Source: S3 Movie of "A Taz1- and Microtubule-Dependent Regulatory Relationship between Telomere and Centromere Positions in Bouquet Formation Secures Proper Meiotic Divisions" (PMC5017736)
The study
The authors ask how the positions of telomeres and centromeres relative to the spindle pole body (SPB, the fungal centrosome) are regulated in meiosis of Schizosaccharomyces pombe, using mutants, a microtubule drug and live imaging.

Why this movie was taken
It is the mutant half of a comparison with wild type. A haploid cell carrying both mating-type genes, so that it can enter meiosis without conjugation, was put into meiosis in nitrogen-free medium. It lacks Bqt1 (bqt1Δ), a meiosis-specific protein known from earlier work to be needed for telomere clustering at the SPB. The only marker shown is GFP-tagged Nuf2, an outer kinetochore component (Ndc80 complex), displayed in greyscale. Each frame is a deconvolved maximal projection of nine planes 0.5 µm apart; frames are 10 min apart (29 frames). By the methods, cells were incubated about 4 h at 30°C, then filmed at 25°C. Single panel; no clock or scale bar visible in the frames supplied.

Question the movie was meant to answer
How do the presence, number and position of Nuf2 signals behave over time during meiosis in a cell without Bqt1?

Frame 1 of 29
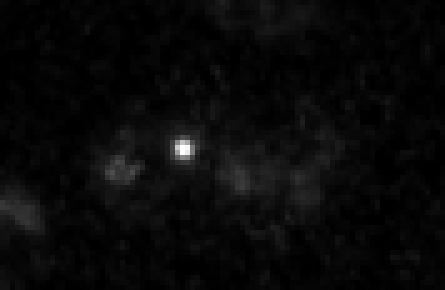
The cell still holds its kinetochores together: Nuf2-GFP forms one compact, bright focus, as expected when all centromeres are gathered in one place. This haploid has three chromosomes, so the focus probably contains three kinetochores too close to resolve, although the projection could also merge foci lying at different depths. The much dimmer patches nearby are probably background or autofluorescence.

In vegetative interphase, fission yeast centromeres are known to cluster beneath the SPB, with the Ndc80 complex, including Nuf2, helping to anchor them. On entry into meiosis, the nucleus normally reverses this layout. Bqt1 and Bqt2 connect telomere proteins to Sad1 in the nuclear envelope, gathering telomeres at the SPB, while centromeres let go and Nuf2 leaves the kinetochores. Telomeres then lead the horsetail nuclear movements, and Nuf2 returns before meiosis I to build kinetochores that can attach to the spindle.

Without Bqt1, telomeres cannot cluster normally. The movie asks whether Nuf2 is still lost and regained, and whether the centromeres separate or stay grouped. The single focus fits a cell before centromere release, but neither SPB nor telomeres are marked, so its attachment to the SPB and the exact meiotic stage are inferred.

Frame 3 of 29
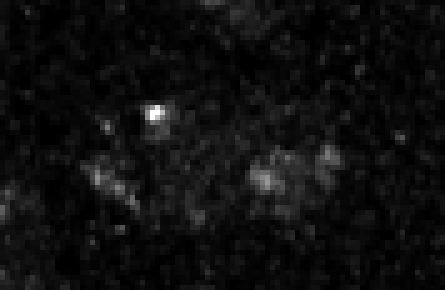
The kinetochores stay together for these 20 minutes and still carry Nuf2. One focus persists in all three frames, so no centromere has clearly separated. The focus is largest ten minutes in, somewhat smaller at twenty, and reaches full display brightness throughout. The haze and speckle around it become more visible, but that does not show Nuf2 leaving: frame-by-frame rescaling would raise a dim background in the same way.

In the latest frame the focus has a faint shoulder on one side. This could be a kinetochore beginning to loosen from the group or one carrying less Nuf2, but a single frame cannot separate that from noise. The focus also shifts by about one to one and a half of its own widths in each interval, while the dim patches do not move with it. The companion movie of this same cell, which marks the SPB, shows the SPB making the same shifts, so the centromeres are travelling beside it. Ten-minute sampling is too sparse to tell whether this is horsetail movement, which is known to be much faster.

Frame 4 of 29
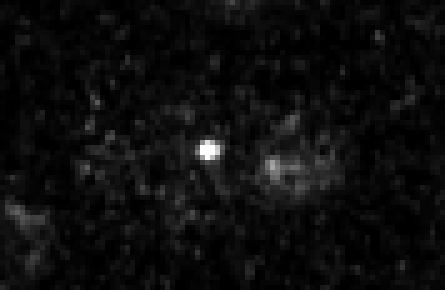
The kinetochores remain gathered and still carry plenty of Nuf2: the focus is rounder and larger than ten minutes ago, well above the surrounding haze. Steady removal or bleaching should not give back a stronger signal, so changes in apparent brightness so far are more likely due to focus depth, deconvolution or brightness scaling. The faint shoulder is also gone, so no lasting separation of a centromere is supported.

The whole cluster has moved by about three of its own widths, while the main dim patch beside it stayed roughly in place. The centromeres therefore travelled as a unit. In the companion movie of this cell the SPB makes the same move and stays next to the focus, as expected if cytoplasmic microtubules pull the SPB and the attached centromeres follow, although microtubules are not marked. The cell has not yet reached the stage when Nuf2 is normally lost, so these frames do not yet show how lacking Bqt1 affects centromere release.

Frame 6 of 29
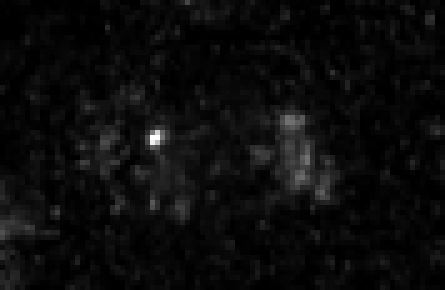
The kinetochores are still held as one group, and the whole group is being carried around the cell. Nuf2 stays in a single focus, which shifts slightly one way in the first ten minutes and then travels several of its own widths in the opposite direction, with no second kinetochore left behind. A reversal like this suits a nucleus, or an SPB with centromeres attached, being pulled by cytoplasmic microtubules. It could be early horsetail movement, but sampling every ten minutes cannot show an oscillation.

Nuf2 may be starting to decline. The focus is faint midway, but the surrounding haze dims with it, so that dip is probably focus or brightness scaling. It is bright again now, though clearly smaller than at frame 4, which could mean less Nuf2 or only a sharper focus. The dim patches have also rearranged without following the focus, so they are probably mobile cytoplasmic autofluorescence and not the fixed landmarks I treated them as.

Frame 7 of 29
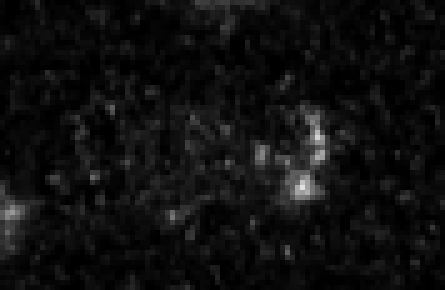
Nuf2 has now largely left the kinetochores, and the centromeres have also been carried across the cell. The compact focus that persisted until ten minutes ago is gone from its place. The companion movie of this same cell shows the SPB more than five focus widths away from its last position, near the dim patches in the other half. Beside the SPB there is one small, weak spot, much fainter than the focus of ten minutes ago. It is probably the remaining Nuf2 on centromeres that are still next to the SPB. The brighter peak and broad halo farther toward the cell end are not at the SPB and are more likely autofluorescence.

Movement and loss have therefore happened in the same interval, and movement alone does not explain the dimming. The timing would match the known release of outer kinetochore proteins in meiotic prophase, and would suggest that Nuf2 can fall without Bqt1-dependent telomere clustering. The weak spot is not much brighter than the surrounding speckle, and one frame could also be dimmed by focus or scaling, so sustained weakness is needed to support removal.

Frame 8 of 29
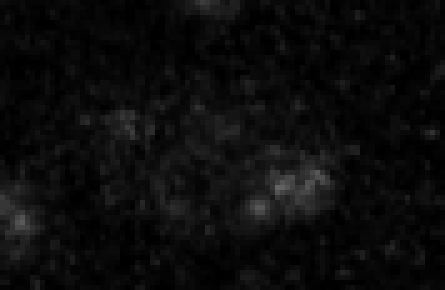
The kinetochores now appear to have lost most of their Nuf2: for a second frame, ten minutes on, no focus stands clearly above the autofluorescent patches. The companion movie of this cell places the SPB near one cell end, just beyond the patches, and no distinct Nuf2 spot lies beside it. The cluster has therefore not simply moved with the SPB and kept its Nuf2. This favours removal of the outer kinetochore in meiotic prophase, apparently without Bqt1, although two frames are still few.

One small, rounded spot lies beside the patches, only about as bright as they are. It is several focus widths from the SPB, so it is more likely a mobile autofluorescent body than Nuf2 remaining on centromeres held there. A detached centromere with a little Nuf2 cannot be excluded, but the spot and its neighbours are too weak to count as separated kinetochores. The haze at the field edges has dimmed too, so the overall darkening is not itself Nuf2 loss.

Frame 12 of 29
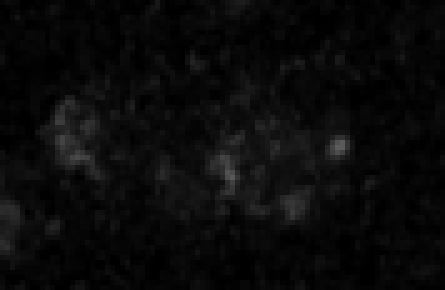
The kinetochores were stripped of visible Nuf2 for only part of this interval, and Nuf2 is now probably coming back. For the first 20 minutes no spot could be told from the shifting patches, even beside the SPB, whose position is known from the companion movie of this cell. A small round spot near one cell end then appears and persists through the last two frames, moving only slightly. It lies next to the SPB in both, so it is very probably centromeres starting to regain Nuf2 and not another autofluorescent body. Nuf2 was thus below detection for about 20–30 minutes, within a longer period of weak signal that began at frame 7.

This strengthens the case that meiotic prophase lowers Nuf2 without needing Bqt1, but the loss looks brief. In the haploid wild-type movie the focus is gone for about three hours. Where the centromeres were while Nuf2 was invisible cannot be seen, though the spot returns at the SPB. The dim patches change number, shape and place from one frame to the next, as mobile autofluorescent material would, and none can be followed as a separated kinetochore.

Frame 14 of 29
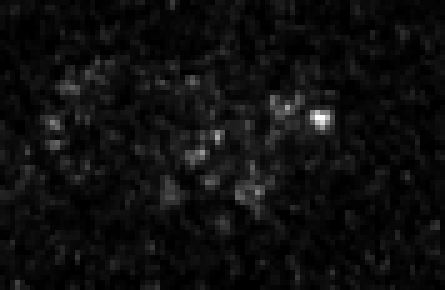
Nuf2 is returning to the kinetochores beside the SPB. The small spot first seen two frames before this interval has persisted, stands out more from the patches after ten minutes, and is now the brightest, most compact signal in the cell. In the companion movie of this cell it stays within one focus width of the SPB, even as both shift. This matches the known reloading of the outer kinetochore before meiosis I (PMC1899494), and suggests that lacking Bqt1 blocks neither Nuf2's loss nor its return. Part of the last jump may be brightness scaling or deconvolution, because background grain and patches brighten too.

The signal is single, so the three centromeres may be gathered together at the SPB; equally, only one may have reloaded enough Nuf2 to be seen. The faint specks beside it resemble the other patches and cannot be counted as kinetochores. The spot stays nearly still at first, then moves about one to two widths. Because it follows the SPB, a stray autofluorescent body is now unlikely.

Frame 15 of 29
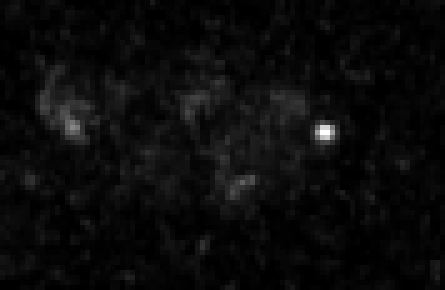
Nuf2 is now back on at least one centromere: the spot that emerged over the last few frames has become a compact, nearly round focus that far outshines everything else in the cell. It lies less than about one width from its position ten minutes ago, so this is very probably the same structure gaining Nuf2. The patches look dimmer beside it, as frame-by-frame rescaling to a brighter peak would produce, so the size of the gain cannot be measured. A passing autofluorescent body is now unlikely, and reloading without Bqt1 is better supported.

The signal remains single, and its uneven outline at frame 14 is gone, so that shape was probably noise. The companion movie of this cell shows the focus next to the SPB. At least one centromere therefore stayed at the SPB, or came back to it, while Nuf2 was weak or absent; others may not yet have reloaded. In the haploid wild-type movie the returning focus is also single but lies about two to five focus widths from the SPB, so position, more than number, sets this cell apart. A weaker peak in the opposite half of the cell sits within diffuse haze and resembles autofluorescence more than a separated kinetochore.

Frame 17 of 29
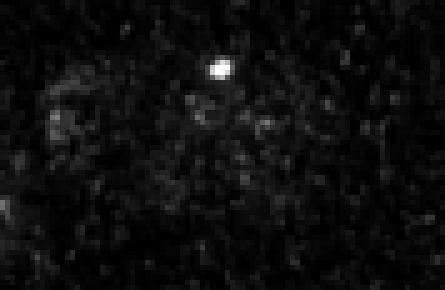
The centromeres that have reloaded Nuf2 are staying together and have now been carried across the cell as one unit with the SPB. The focus gains a larger bright core over the first ten minutes while staying within about half its width. It then jumps about six widths, from near one end toward the cell's middle and closer to one side, and no comparable second focus is left behind. The companion movie of this cell shows the SPB making the same jump and remaining beside the focus. Nuf2 has therefore returned stably, which strengthens frame 15's conclusion, although display saturation hides how much more has loaded.

A move this large suggests cytoplasmic microtubules pulling the SPB, perhaps late horsetail movement, with centromeres following in place of clustered telomeres; the microtubules themselves are not marked. The focus is slightly elongated now, by too little to count as kinetochore separation or a spindle. A single focus could hold all three centromeres or only one that has reloaded. The weaker patch in the opposite half stays diffuse and changes shape, which supports autofluorescence over a second kinetochore.

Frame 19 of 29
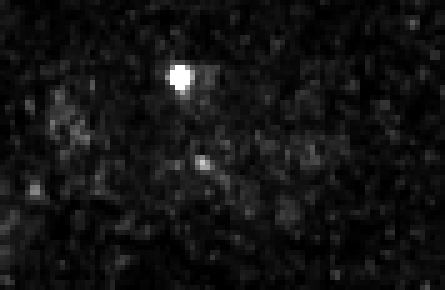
The reloaded centromeres remain together beside the SPB, and they probably now carry more Nuf2. The focus barely moves in the first ten minutes, then shifts about two of its own widths as a single body. It is rounder and its bright core is larger than at frame 17, against similar background grain, which suits continued kinetochore assembly before meiosis I. The dip at frame 18 came with a darker, smoother background, so it is probably scaling or deconvolution, not Nuf2 loss. The slight elongation at frame 17 has not developed into a split, so there is no sign of a spindle pulling kinetochores apart.

A much weaker compact spot now stands about four focus widths away, toward the cell's middle. It could be a centromere apart from the group with little Nuf2, and faint specks lay nearby ten minutes earlier, but only persistence and brightening would make it a kinetochore. A similar spot just beyond the nearer cell end lies beside a separate SPB in the companion movie, so it is probably Nuf2 in a neighbouring cell.

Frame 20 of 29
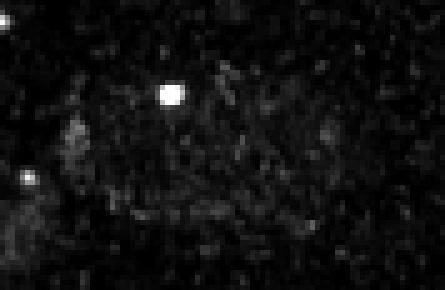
The reloaded centromeres are still held as one group beside the SPB, with no sign of meiosis I beginning. The Nuf2 focus moves by less than one of its own widths and stays saturated and about the same size. It is slightly wider than tall now, but too little to mean kinetochores being pulled apart on a spindle. The SPB and the centromeres with it have therefore moved little between these two time points, though faster back-and-forth movement could be missed.

The weak compact spot that stood toward the cell's middle has gone, so it was probably noise or autofluorescence; a centromere steadily loading Nuf2 should have persisted and brightened. The spot beyond the nearer cell end does persist, a little sharper, and another appears at the field's edge. Each lies beside its own SPB in the companion movie, so both very probably report kinetochores of neighbouring cells and are not separated centromeres of this one.

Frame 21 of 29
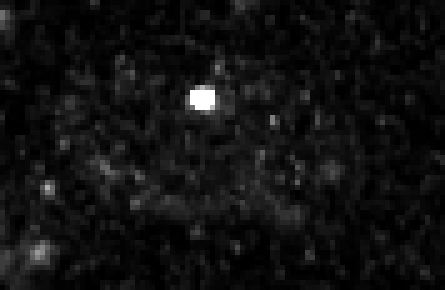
The reloaded centromeres are still held as one group, and meiosis I has not visibly begun. The single Nuf2 focus moves a little more than its own width toward the cell's middle, leaving no second focus behind. Its compact core stays saturated and almost unchanged in size, so neither further Nuf2 loading nor the start of kinetochore separation can be claimed. The group has now stayed together for about an hour since Nuf2 clearly returned, although three unresolved centromeres and one strongly loaded centromere would still look alike.

The companion movie shows the SPB moving with this group, so it is still being carried beside the SPB; the surrounding haze also shifts, so part of the movement could be the whole cell drifting. The spots beyond the nearer cell end and at the field edge shift and dim, but both still lie at the SPBs of neighbouring cells, so neither is a kinetochore of this cell.

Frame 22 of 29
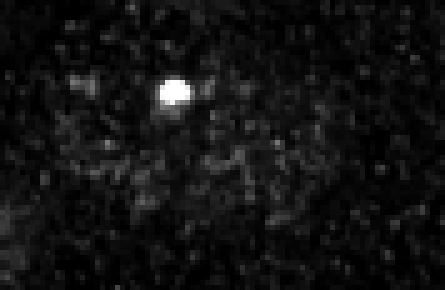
The reloaded centromeres remain one group and have been carried about one focus width back toward the nearer cell end, undoing much of the shift seen ten minutes earlier. This back-and-forth suits a nucleus, or an attached SPB, still being pulled by cytoplasmic microtubules, but the haze also rearranges, so drift of the whole cell may contribute.

The Nuf2 focus has a slightly larger saturated core, by about a pixel each way. Further loading is possible, but so are sharper focus or brightness scaling. A faint skirt now extends from one side, toward the cell's interior. It could be a kinetochore with less Nuf2 loosening from the group, or simply out-of-focus light or movement while the planes were collected; it is far too dim to count as a second kinetochore. The nearby weak patches resemble the usual background. Separation on a meiosis I spindle is therefore still not visible, and a lasting or brightening extension would be needed to support it.

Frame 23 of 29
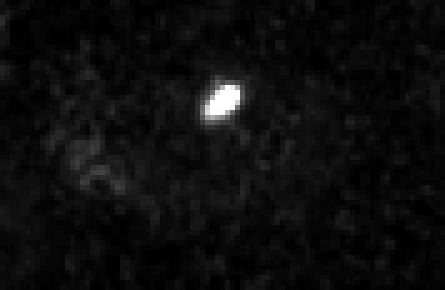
The grouped centromeres have probably begun to spread along one axis, the first hint that meiosis I may be starting. The Nuf2 focus, compact ten minutes ago, is now nearly twice as long as wide, a much larger change than the small elongations I dismissed at frames 17 and 20. The companion movie of this cell shows a single SPB at one end of the stretch and none at the other. The kinetochores therefore seem to be spreading away from the SPB; a spindle too short to resolve its poles could be involved, but so could centromeres loosening from the SPB and from one another without one. The stretch is still continuous, so no kinetochore can be counted separately. Movement while the planes were collected could also smear a single cluster, although its long axis does not follow the net displacement.

The whole group has also moved about one and a half widths toward the cell's middle, leaving no second focus behind. The background is darker beside it, as expected if the display is rescaled to a brighter Nuf2 peak, but saturation prevents measuring any gain. The skirt seen at frame 22 may have been an early sign of this spreading. Continued lengthening or a split would support a spindle; rounding up again would argue against it.

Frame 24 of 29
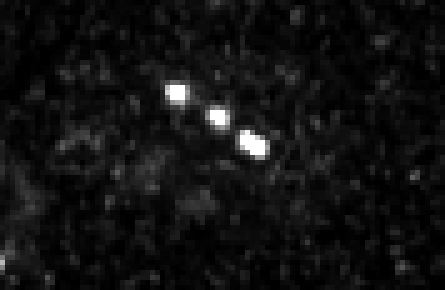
The kinetochores have come apart along a single line, so meiosis I has very probably begun and a spindle is now pulling on them. Where one Nuf2 body lay ten minutes ago, three strong foci are now nearly evenly spaced over about four focus widths. Microtubules are unmarked, but the companion movie shows a clear SPB just beyond one end of the row and a much fainter signal beyond the other, as two spindle poles would lie. This row is roughly perpendicular to the stretch at frame 23, so that stretch was either not the spindle axis or the spindle has since rotated.

The single focus clearly held several kinetochores, not one reloaded centromere as I had allowed. The centromeres were therefore grouped before they separated, and probably already while Nuf2 was reloading, although others could have joined the group before they were visible.

Three foci could be the three chromosomes, each with its sister kinetochores together. One end focus is larger and elongated along the row, however, so it may hold two kinetochores, perhaps sisters starting to split. The middle focus may belong to a chromosome still moving or not yet settled toward a pole; without homologous partners, chromosomes here cannot attach in the normal paired way.

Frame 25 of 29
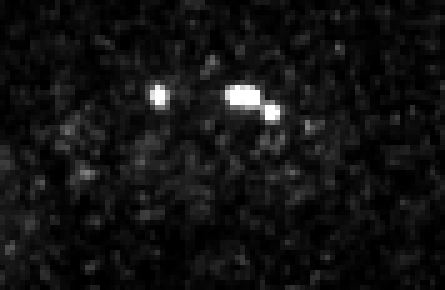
The kinetochores are still being pulled along an axis, and their grouping is becoming lopsided, as meiosis I on a spindle would produce when chromosomes have no homologous partners. The row of Nuf2 foci has lengthened from about four to five focus widths and turned by roughly 25 degrees. One focus now lies alone, with the gap beside it nearly doubled, while the rest sit close together at the other side. Separated kinetochores that stay roughly aligned support a spindle, although the row is now slightly bent.

The middle focus has become elongated and the formerly elongated end focus compact. One kinetochore may have moved from the end pair to join the middle one, giving about four kinetochores and so at least one split sister pair. Identities cannot be followed over ten minutes, however, and stretching or saturation could also alter these shapes. Two clean pole groups have not formed, so segregation is probably incomplete.

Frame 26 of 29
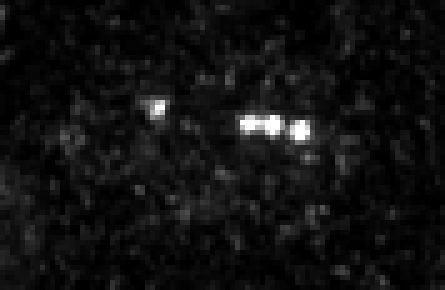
The kinetochores are still spreading along a stable axis, and at least four Nuf2-bearing bodies can now be counted. The elongated middle focus of ten minutes ago has resolved into two touching foci, leaving one kinetochore signal alone and three on the other side. A haploid has only three chromosomes, so four foci imply that at least one sister pair has split, which strengthens frame 25's tentative count. In fission yeast, sister centromeres often split transiently in meiosis I, more so in cells lacking chiasmata, as they are pulled toward opposite poles (PMC8061696).

The row is about a quarter longer, its direction is almost unchanged and its bend has straightened, as expected under pull from a lengthening spindle. The three foci on one side have not gathered at a pole, so the inner two may be lagging. The lone focus is dimmer, but the companion movie shows the SPB beside it dimming too, so this end has probably drifted out of focus and its dimness does not mean fewer kinetochores. Segregation is therefore unfinished about 20 minutes after separation was first seen.

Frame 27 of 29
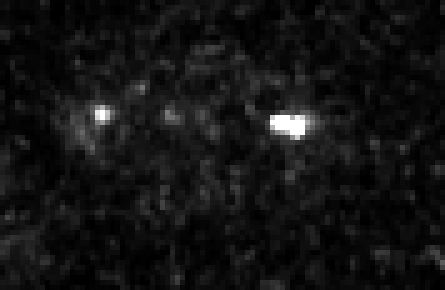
The kinetochores have now sorted into two opposite groups, as expected in anaphase I, and the split is probably unequal. The three Nuf2 foci that were strung out on one side have drawn together into one elongated, saturated body about half as long as their row. Its outer edge has barely moved, so the inner kinetochores seem to have caught up with the outer one, probably by moving to a pole. This fits frame 26's idea that they were lagging.

The lone kinetochore has moved about three focus widths farther away, lengthening the whole array by roughly a third along much the same axis. The companion movie shows the two SPBs moving about a quarter farther apart, each staying beside its Nuf2 group, so spindle elongation drives this and cell drift alone does not.

The lone focus remains smaller and dimmer. One whole chromosome here and two in the large group would fit, because lasting separation of sisters at meiosis I is rare in haploid and other achiasmate fission yeast meiosis when Sgo1 is present (PMC8061696). A single sister cannot be excluded, since the merged foci cannot be counted and brightness is unreliable. The weak spots between the groups are too dim to be called lagging kinetochores.

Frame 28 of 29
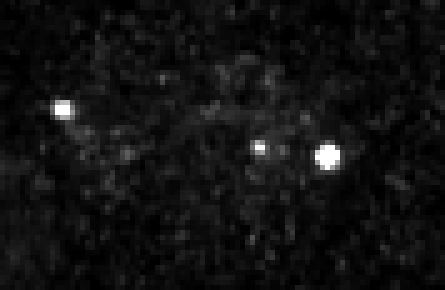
The spindle is probably still elongating in anaphase I, and one kinetochore is lagging behind the poles. The two end Nuf2 foci have moved outward by similar amounts, about two focus widths each, lengthening the array by roughly 45% and tilting it only slightly. Movement at both ends favours spindle elongation over the cell drift I allowed for at frame 27.

The larger group has rounded into one compact body, as expected for kinetochores gathered at a pole. A smaller, dimmer focus now sits inside it, close to the line joining the ends and near where the group's inner edge lay ten minutes ago. It was probably part of that group and was left behind, so the sorting I described at frame 27 was incomplete. It could be a single sister, perhaps attached to both poles, though a previously dim kinetochore coming into focus is possible. The lone end focus is brighter, so its earlier dimness was weak evidence for fewer kinetochores.

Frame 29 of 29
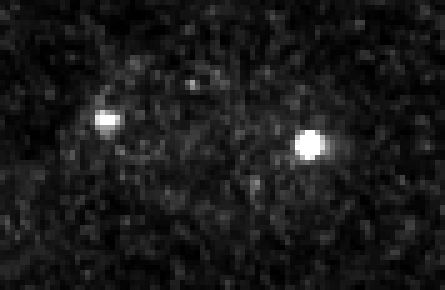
The cell has probably finished anaphase I: the lagging kinetochore is gone from between the poles, and the two Nuf2 groups have stopped separating and moved back toward each other. The distance between them falls by about a quarter; the smaller group moves inward by roughly two focus widths and the larger by about one. Spindle breakdown, letting the separated nuclei relax inward, would explain this, and the groups also move back together after anaphase I in the haploid wild-type movie. A tilted spindle would, however, also look shorter in projection.

The laggard probably joined the larger group, which was nearer and now has a slightly broader saturated core. It could instead have joined the smaller group, which is also a little wider, or dimmed. The groups remain unequal, fitting uneven segregation without homologous partners.

Overall, without Bqt1 this cell's Nuf2 focus faded abruptly at 60 minutes, was undetectable for only about 20–30 minutes, and returned by 100 minutes as a single weak focus that grew stronger. Several kinetochores were resolved only at meiosis I. With the companion movie, Nuf2 lay beside the SPB before the loss and again from its return until then; centromere positions while Nuf2 was undetectable remain unseen.

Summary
In vegetative fission yeast, the Ndc80 complex, including Nuf2, helps hold centromeres together at the SPB. On entry into meiosis, telomeres normally take over that position, outer kinetochores disassemble and centromeres detach; Nuf2 returns before meiosis I (PMC1899494). In this bqt1Δ cell, Nuf2 marked one compact, moving kinetochore group from 0 to 50 min. At 60 min only a weak spot remained, and Nuf2 was not distinguishable from background at about 70–90 min. It was visible again as a small spot from 100 min and prominent by 130–140 min. It stayed one focus, which brightened and travelled as a unit until 210 min. The companion movie of this same cell shows the focus beside the SPB whenever it was visible, and moving with it. The focus stretched at 220 min and resolved into three aligned foci at 230 min, then four at 250 min, between two SPBs that were moving apart. The foci sorted toward two poles, with one laggard at 270 min. By 280 min two unequal groups remained, closer together than ten minutes before, perhaps after spindle breakdown.

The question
Largely answered for this cell. The signal was single in frames 1–6, weak or absent in frames 7–10, single and recovering at the SPB from frame 11, and multiple and aligned from frame 24. Nuf2 can therefore fall sharply without Bqt1, but centromeres were at the SPB before the loss and again when Nuf2 returned. The haploid wild-type movies differ in two ways: the focus is gone for about three hours, and it returns, also as one focus, about two to five focus widths from the SPB. A single returning focus is thus not peculiar to the mutant; its position at the SPB and the short absence are. This suggests that losing Bqt1 lets centromeres stay at, or come back to, the SPB. The movies cannot show where centromeres were while Nuf2 was undetectable, telomeres are unmarked, and each genotype is one cell.

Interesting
1. *Brief loss, then reloading at the SPB (frames 7–14).* Centromeres may have stayed anchored, so losing visible Nuf2 may not be enough to release them. In earlier work about half of bqt1Δ cells completed meiosis, helped by chance contact between a centromere and the SPB (PMC5674143). Confidence is moderate, since re-attachment is possible. Imaging a constitutive centromere marker such as Mis6 or Cnp1 with an SPB marker, in many cells, would test it.

2. *Four foci in a haploid (frame 26), then a laggard (frame 28).* With only three chromosomes, at least one sister pair has probably split. Transient splitting is known without chiasmata, although lasting separation of sisters at meiosis I is rare when Sgo1 is present (PMC8061696), so the split need not be permanent. Confidence is moderate for splitting and low for the cause. Tagging one centromere with lacO/LacI-GFP, with and without Bqt1, would separate the mutation's effect from that of lacking homologues.

3. *Large displacements of the single group with the SPB (frames 4–6 and 15–17).* Centromeres may be dragged by the moving SPB where telomeres normally lead. Confidence is high that the two move together and low for the force, because sampling is sparse and microtubules are unmarked. Imaging every few seconds, with dynein removed, would test this.

